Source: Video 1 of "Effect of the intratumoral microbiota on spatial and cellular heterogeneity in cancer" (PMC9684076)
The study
The authors map bacteria inside human oral and colorectal tumours and use co-cultures to test how a common tumour bacterium, Fusobacterium nucleatum, affects cancer cells and immune cells.

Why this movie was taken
Colorectal cancer (CRC) spheroids expressing LifeactGFP were kept with or without F. nucleatum (MOI 100, 12 h), then embedded in collagen gel containing evenly distributed neutrophils and filmed by live confocal microscopy for about 18 h. Left, without bacteria; right, with bacteria (labelled in the opening view; the same order is presumed in the later view). The opening view shows neutrophils in magenta over a grey image with the dark spheroid; scale bar 100 µm. A magnified view shows computer-rendered surfaces of neutrophil objects inside the spheroid boundary (pale green, from LifeactGFP), coloured by object volume from 0 (violet) to 25,000 µm³ (red); scale bar 50 µm. Clock is h:min:s and may restart between views. The bacteria are not shown in a separate colour.

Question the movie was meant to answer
Does F. nucleatum in a spheroid change how neutrophils move and are arranged in and around it, and if so, how and when?

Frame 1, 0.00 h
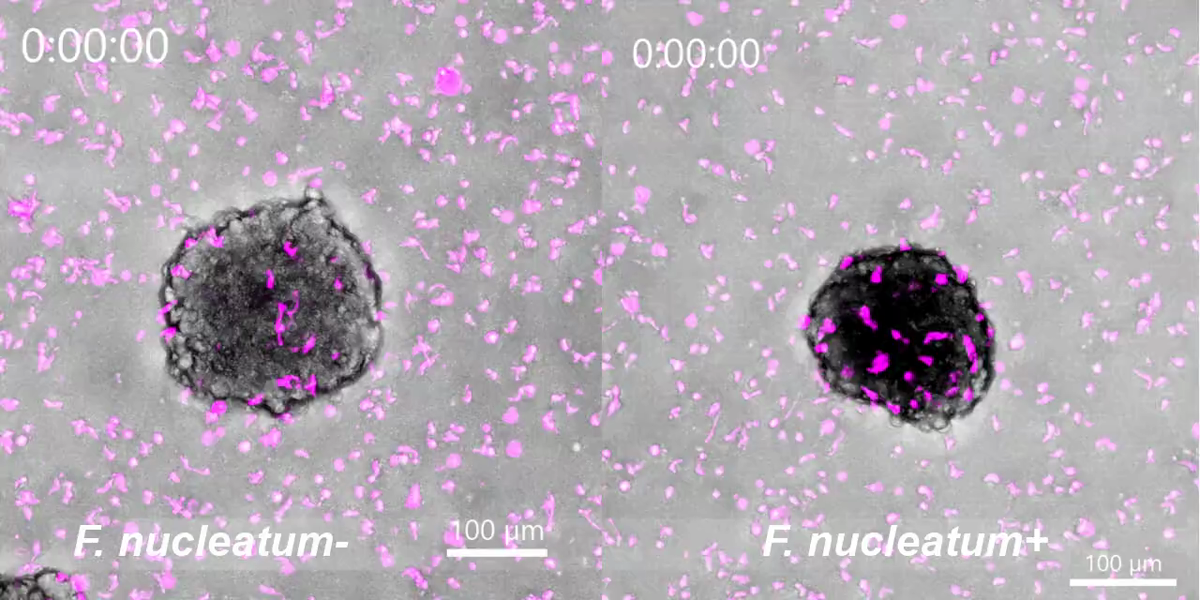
Two colorectal cancer spheroids sit in collagen seeded with neutrophils, innate hunters that crawl amoeboidly by pushing out an actin-rich front and squeezing through matrix pores. Neutrophils normally follow gradients of chemokines such as CXCL8 and of bacterial products such as formyl peptides, and in other settings those that reach a target release LTB4, which recruits more and builds a swarm. The experiment asks whether a tumour colonised by F. nucleatum, through its bacteria or the cancer cells' response to them, redirects this traffic.

At the start, neutrophils remain dispersed through the gel around both spheroids, without a dense collar at either edge. Many are elongated or irregular rather than round, consistent with polarised, migratory cells, though one frame cannot show movement. Some already overlap both spheroids, covering about 16% of the infected one and 9% of the other; they may have contacted it before filming began, or lie above or below it.

The infected spheroid is smaller, about 180 µm across against 235 µm, and more opaque, with a few rounded cells bulging from its lower margin. This could reflect compaction or cell death after the 12 h co-culture, but also ordinary variation between spheroids. The uninfected gel is two to three times richer in neutrophil signal, so the infected tumour starts with more neutrophils despite a sparser supply, and later comparisons should consider redistribution, not just counts.

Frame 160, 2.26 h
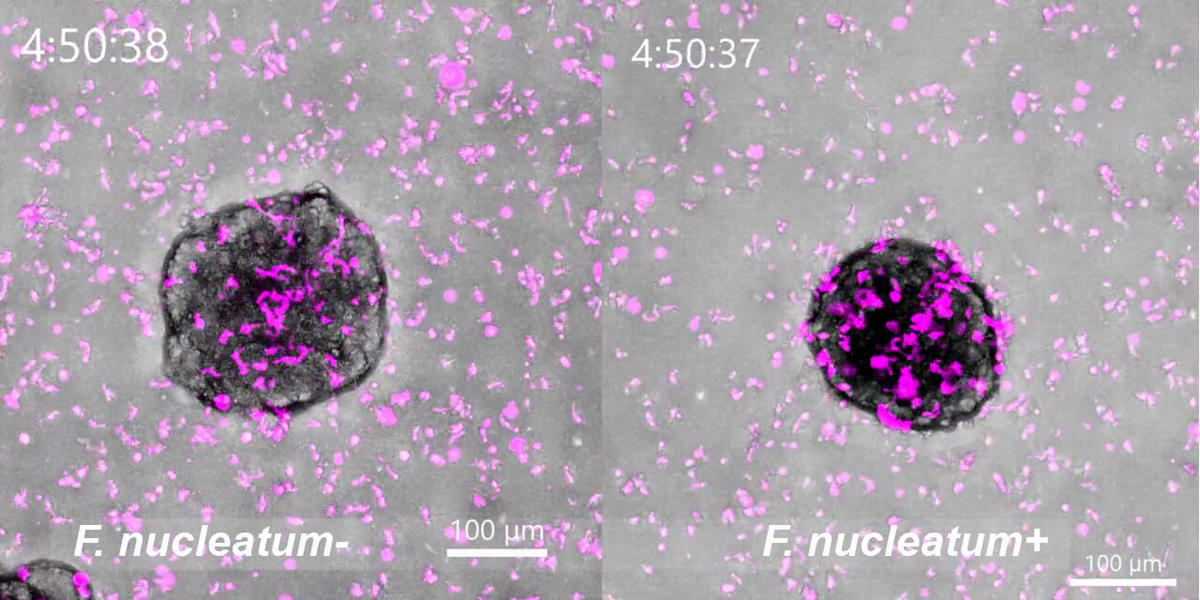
Neutrophils are being recruited to both tumours, but on the infected one they gather into clear clumps and stay put more. Between the start and 4 h 50 min on the movie's clock, neutrophil signal over the uninfected spheroid rises from about 9% to 20% of its area, mostly as separate, elongated cells that move on between views, as expected of crawling single cells. Tumour cells alone therefore seem to attract or retain some neutrophils.

On the infected spheroid coverage rises from about 16% to 38%. Clumps build at opposite margins by about 2 h, then one forms over the lower body by about 3 h 30 min. The left-shoulder clump has largely loosened by 4 h 50 min, whereas the right-flank and lower-body ones persist and another appears at the lower edge. A site on this tumour holding a neutrophil is more likely to hold one five to six minutes later (overlap beyond chance about 0.60, against 0.37 without bacteria), whereas the two gels match (about 0.46-0.48). Local arrest or quick replacement is therefore probable, although larger clumps alone raise this value. In other systems clustering neutrophils make the LTB4 that draws in more (PMC7372224), and F. nucleatum makes a colorectal cancer line release CXCL8 (PMC11784648); neither is visible here.

The gel is not obviously emptied, so recruitment is probably local. Overlap in depth could exaggerate clumping, and true infiltration is unproven. Both spheroid margins have smoothed, suggesting that the tumour cells remain cohesive.

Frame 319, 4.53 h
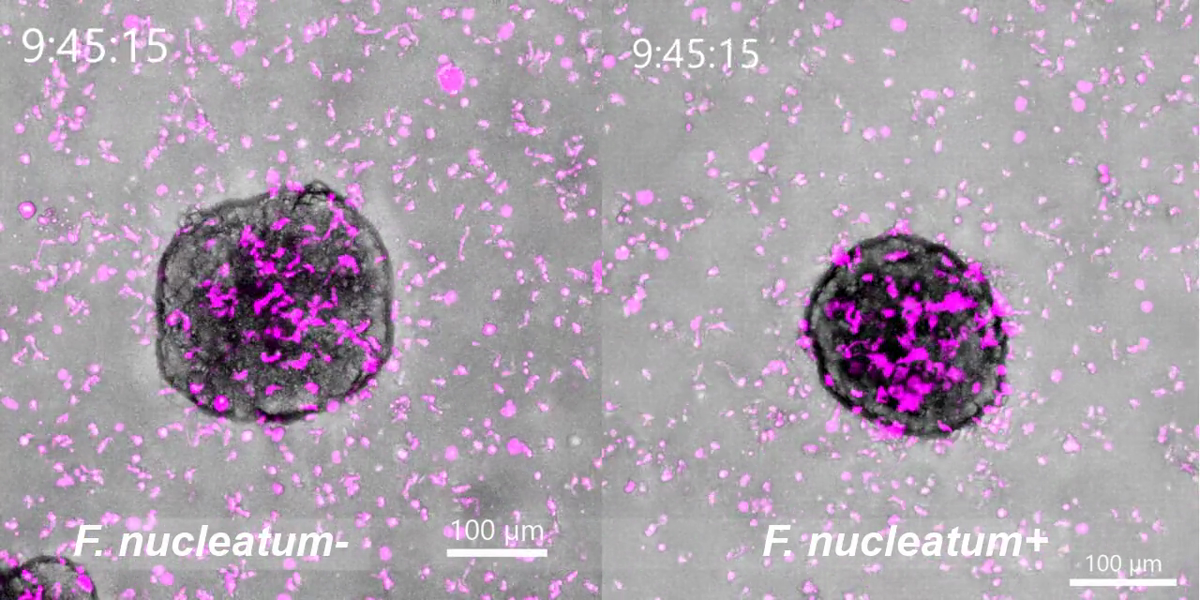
Recruitment levels off on the infected tumour while the uninfected one keeps filling. Between 4 h 50 min and 9 h 45 min neutrophils go on covering about 38% of the infected spheroid, which suggests that arrivals now nearly match departures there. Over the uninfected one coverage rises from about 20% to a quarter, so its slower, mostly single-cell recruitment has not finished.

On the infected spheroid, the clump at the lower edge breaks up and others form and dissolve over the centre and right flank, but the lower-body clump, some tens of micrometres across and thus probably several cells, stays occupied throughout, as do several smaller sites. Occupied places here also remain so for longer: overlap beyond chance after about an hour and a half is 0.32, against 0.13 without bacteria. This supports a few lasting foci with a more mobile crowd between them, probably around bacteria or stressed tumour cells. Crowding over a smaller tumour, or fixed haze from cells at other depths, could contribute.

Over the uninfected spheroid, elongated neutrophils rearrange between frames, and their loose groupings near the centre do not last. Both tumours enlarge slightly, the infected one a little more, with borders intact, so neutrophil contact is not visibly destroying them.

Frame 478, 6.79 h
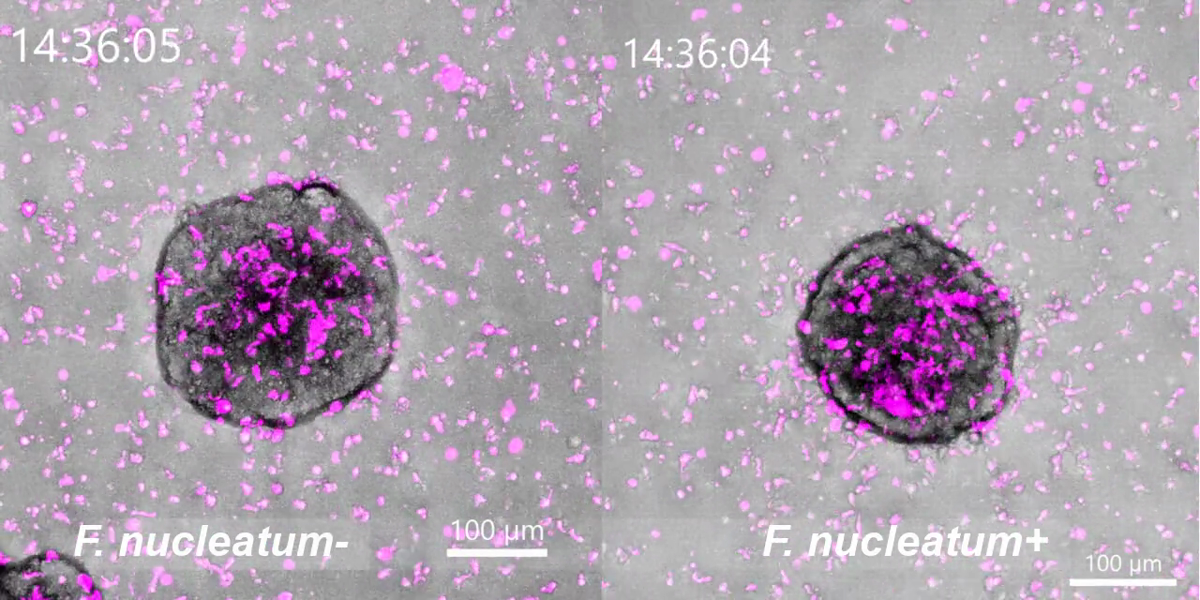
Neutrophils remain mobile on both tumours, and the infected one still holds the denser, more stationary crowd. On the uninfected spheroid, elongated cells line up into branching chains around 10 h 33 min to 11 h 25 min, then disperse. By 14 h 36 min one compact group stands right of centre among many separate cells. Clumping is therefore not exclusive to infection; what differs is its density and persistence.

On the infected spheroid, central clumps loosen, but the lower-body focus established hours earlier stays occupied almost without a break, perhaps around a lasting source of bacterial products or dying cells. Occupied sites still keep their neutrophils over five to six minutes more often than without bacteria (overlap beyond chance 0.54 against 0.42), a smaller gap than before. That spheroid widens by a little under a tenth, from about 204 to 218 µm, and looks less opaque, suggesting growth, swelling or looser packing.

Neutrophils in both gels keep the same mixture of shapes, with roughly a quarter more than twice as long as wide, so they have not visibly rounded up with age or death. Their signal in the uninfected gel falls somewhat, which could mean continued recruitment or a dimming label.

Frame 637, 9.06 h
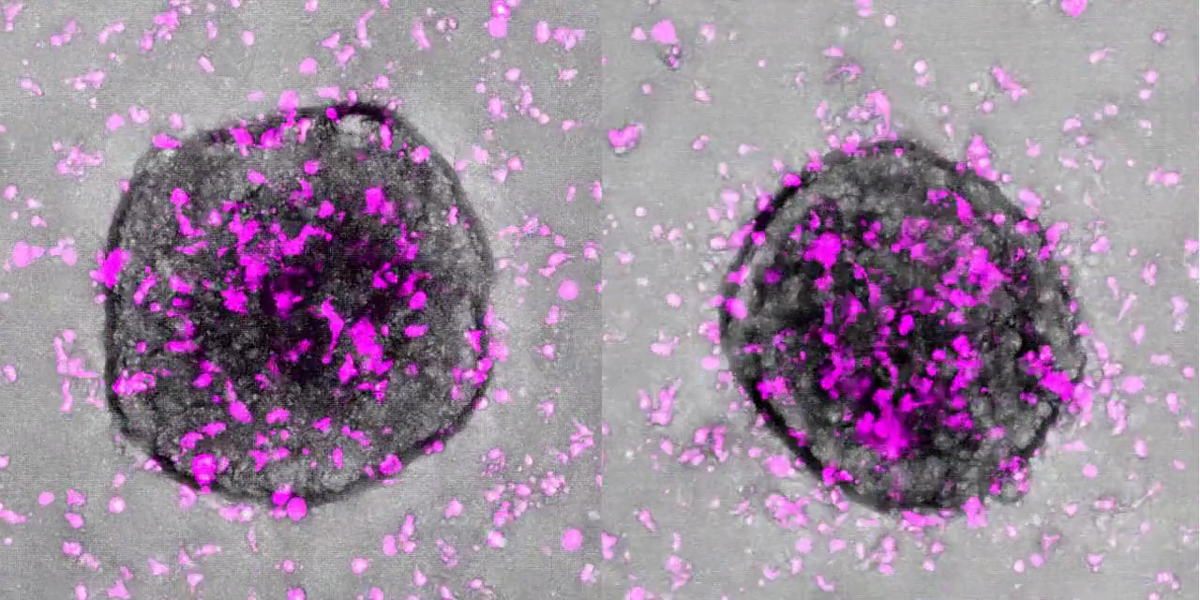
Neutrophils are still crawling and regrouping late in the recording, and the infected tumour keeps its gathering places. Its lower-body cluster partly splits near 15 h 51 min on the movie's clock, then re-forms in the same region and remains in the latest view; a smaller group on the upper-left body also recurs, with another along the right margin. Repeated assembly in the same places supports lasting local stimuli, such as bacteria or damaged tumour cells, relayed by neutrophil signals, though neither source is visible. The haze around the cluster could be cells at other depths or released contents; extracellular traps cannot be identified.

Over the uninfected spheroid, long cells briefly form strands, then appear shorter and more separate, but the compact group right of centre recurs through much of this period. A lasting neutrophil focus thus does not strictly require bacteria; the infected tumour has more and larger ones. Elongated cells are plain on both tumours, consistent with continued motility.

The spheroids' apparent enlargement is mostly magnification; both borders stay intact, without clear tumour breakdown.

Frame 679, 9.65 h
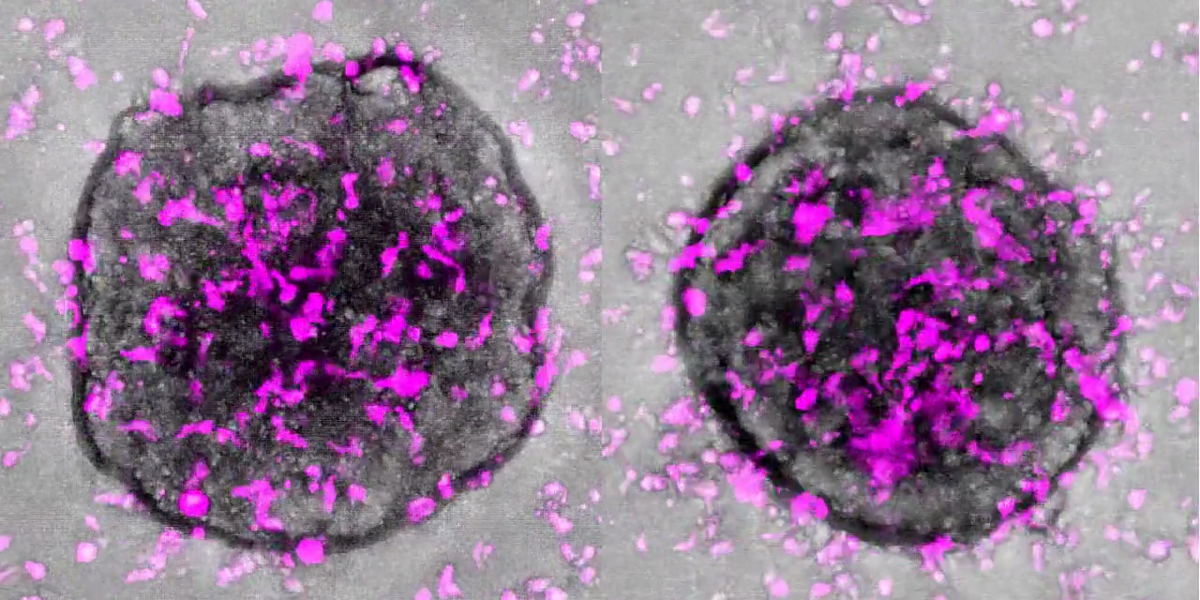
The infected tumour holds neutrophils at more than one lasting site while cells between those sites keep moving. The lower-body cluster changes outline but stays in place, and the smaller group on the upper-left body also persists. Between them, elongated cells and loose arcs form and disperse from view to view. This fits anchored foci within a mobile crowd, probably held by local bacteria or damaged tumour cells. Either the same neutrophils have arrested there or newcomers replace those that leave; these views cannot separate the two.

Over the uninfected tumour, the compact group right of centre loosens within the first quarter of an hour, and elongated cells then regroup without a dense focus. Its stimulus has probably faded, or its cells have moved on, while the infected foci hold. A few rounded cells stay on its lower rim, so arrest itself does not require bacteria. A group gathers late along its upper rim, where the border looks slightly indented; a causal link is unproven. Magnification continues, so the larger outlines do not show growth.

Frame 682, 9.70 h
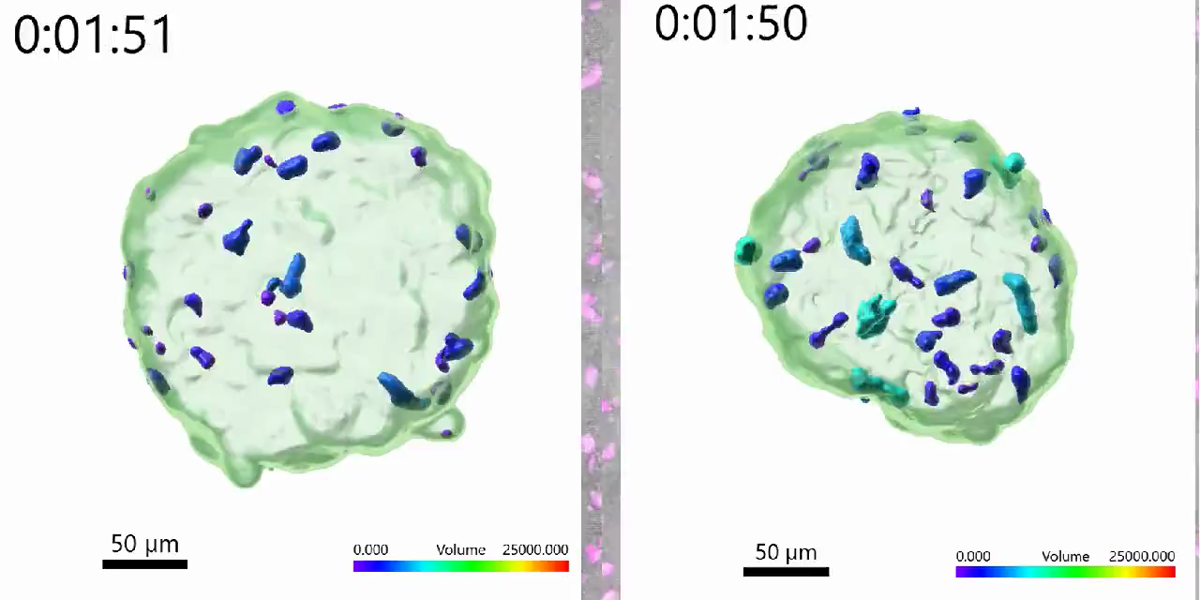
Neutrophils already occupy both tumours at the outset, and the infected one already holds larger groups. The clock has restarted at under two minutes, so this view shows the recording's beginning rather than a late dispersal of the clusters. In later matched time points the neutrophil patterns agree with the opening view, with the uninfected tumour turned by half a turn, which confirms which tumour is which. Some twenty to thirty rendered objects sit on each tumour; in the uninfected one all are small, below about 6,000 µm³, whereas half a dozen in the infected one reach roughly 7,000-11,000 µm³. A neutrophil is typically only a few hundred cubic micrometres, so these are probably touching cells, inflated by optical blur along depth.

Small clusters on the infected tumour therefore precede the large flank clumps that build by about 2 h. Contact during embedding, or before filming, could have seeded them through bacterial products or chemokines. Some objects appear veiled by the LifeactGFP tumour surface, which supports entry, although many sit near the margin and could merely adhere there.

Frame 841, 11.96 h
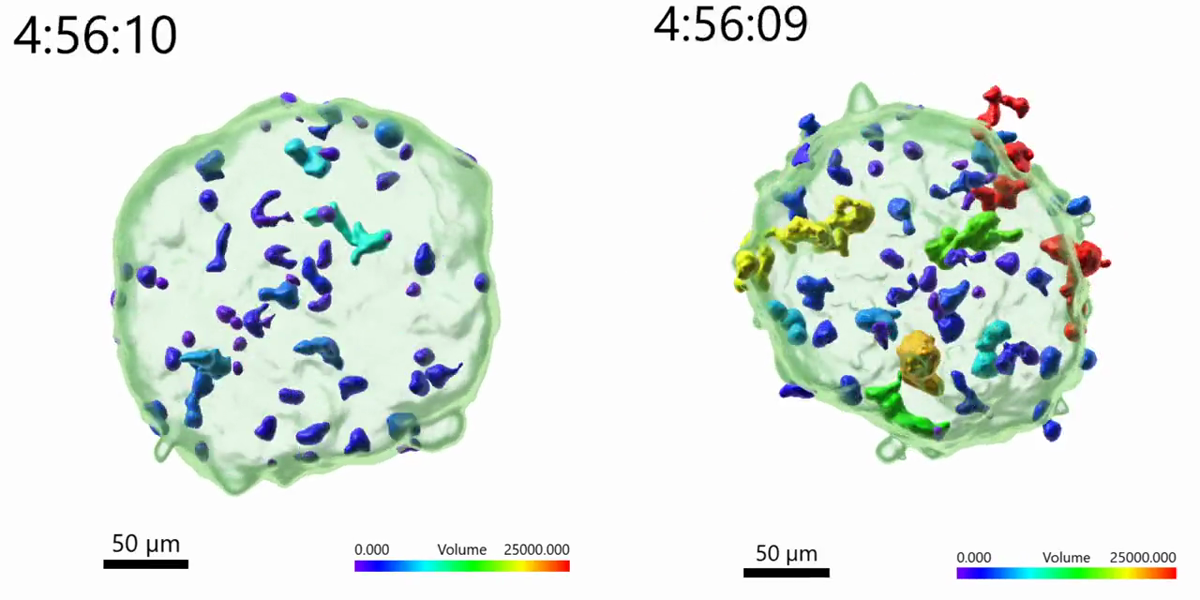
Neutrophils on the infected tumour assemble into large swarm-like clusters, while those in the uninfected tumour accumulate mainly as separate cells. A right-flank cluster flickers up from about 1 h 13 min and nears the top of the volume scale at 1 h 46 min; the left flank follows at 1 h 57 min. Both are established by about 2 h 20 min. Such build-up within tens of minutes suggests self-amplifying recruitment, probably relayed by LTB4 or CXCL8. Single jumps must be read cautiously, because touching cells rendered as one object can double its volume between views.

The left-flank cluster breaks up by about 4 h 15 min, rejoins, and is smaller at 4 h 56 min, as others form along the upper right. In the lower body, a compact group settles by about 3 h and grows more steadily, from roughly 13,000 to 20,000 µm³, matching the lasting focus in the opening view. Several flank clusters straddle or extend beyond the tumour surface, so they probably draw on gel neutrophils and are not purely infiltrates.

The uninfected tumour also gains objects, but its few groups stay near or below 13,000 µm³ and do not last. Attraction thus needs no bacteria; early, sustained large clusters form only on the infected tumour.

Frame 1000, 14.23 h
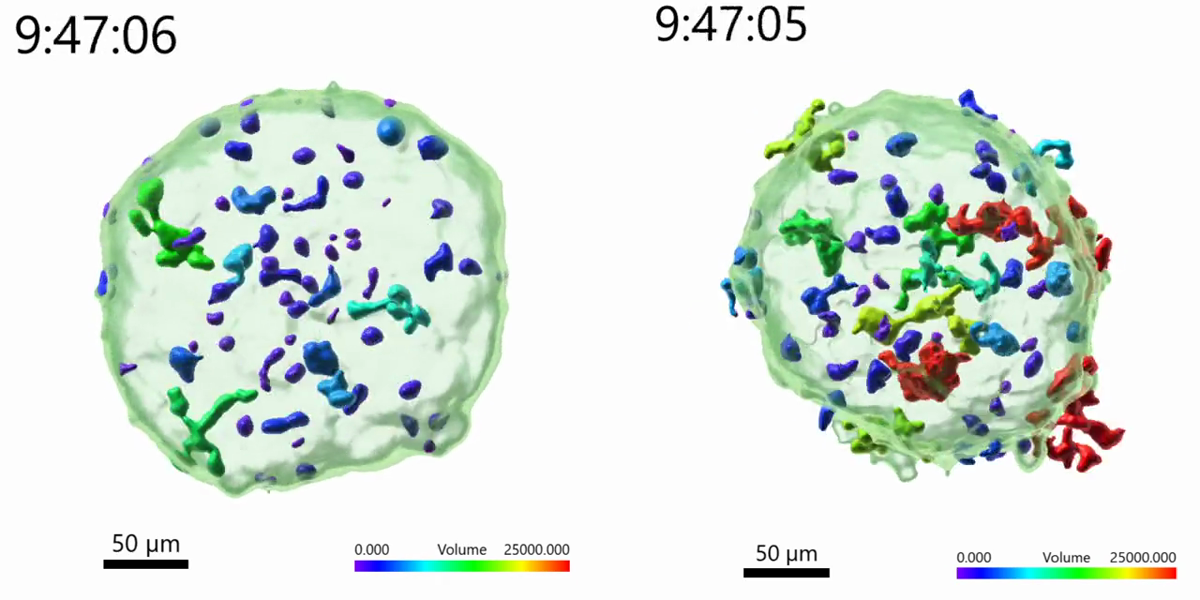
Neutrophils in the infected tumour now show two kinds of gathering: one anchored, compact cluster and a surrounding network that repeatedly joins and breaks apart. The lower-body cluster stays in place in every view, reaching near the top of the volume scale by about 6 h, dipping to roughly 19,000 µm³ near 7 h 24 min, then recovering. Above it, branched chains link toward the right flank around 6 h to 6 h 36 min, split into medium-sized groups by about 7 h, and re-form by about 8-9 h. Such quick reversals suggest crawling cells making and losing contact, perhaps as swarm signals rise and fade, more than mass death and replacement. The stable core probably surrounds a persistent source, such as bacteria or damaged cells. A large group also appears at the lower right by 9 h 47 min, mostly outside the tumour.

The uninfected tumour holds mainly separate cells and continues to gain them. Its groups now become larger as well, reaching roughly 15,000-18,000 µm³ between 7 h 50 min and 8 h 51 min at changing places, but each lasts only minutes as a single mass. Large contact groups therefore form without bacteria too; what they lack is an anchor. Both tumour borders remain largely intact.

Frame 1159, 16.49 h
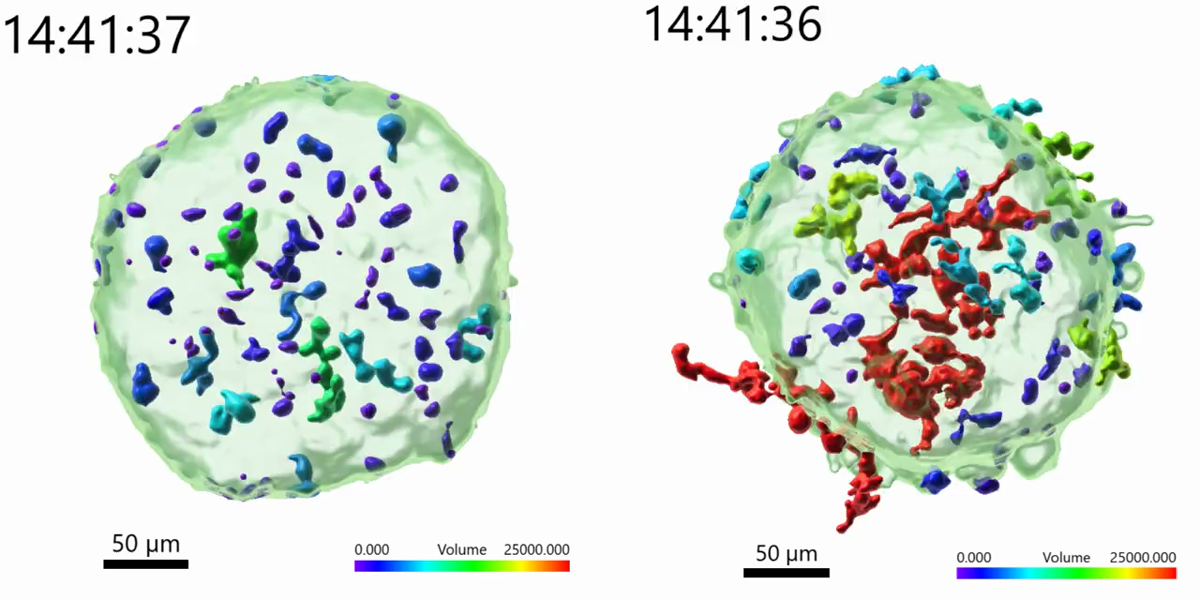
The infected tumour's anchored neutrophil cluster becomes the base of a branched network whose links keep opening and closing. From about 10 h it joins at times with the groups above it in a chain running to the right flank, and a large central mass is present in most views over the next four hours. The links are brief: near 14 h 12 min the mass lies in medium-sized pieces, and within half an hour it is one chain again. Neutrophils are not lost at these breaks, so cells probably keep crawling while overlapping signals from several foci hold the crowd together. Because the volume scale saturates, further growth may be hidden.

The margin turns over faster: the lower-right group has dispersed by about 10 h 50 min, and at 14 h 42 min a long chain trails from the lower-left edge into the gel, either recruits streaming in or cells leaving.

The uninfected tumour now also forms large groups. One chain in its upper-left body reaches about 24,000 µm³ near 10 h 09 min and stays large, with interruptions, until about 10 h 50 min. From about 11 h 15 min a compact group of roughly 10,000-17,000 µm³ keeps returning to one place nearby, the site that lies right of centre in the opening view. The infected tumour differs by having more and larger masses. It also shows more changing surface projections, possibly tumour-cell protrusions or blebs, though surface rendering could contribute.

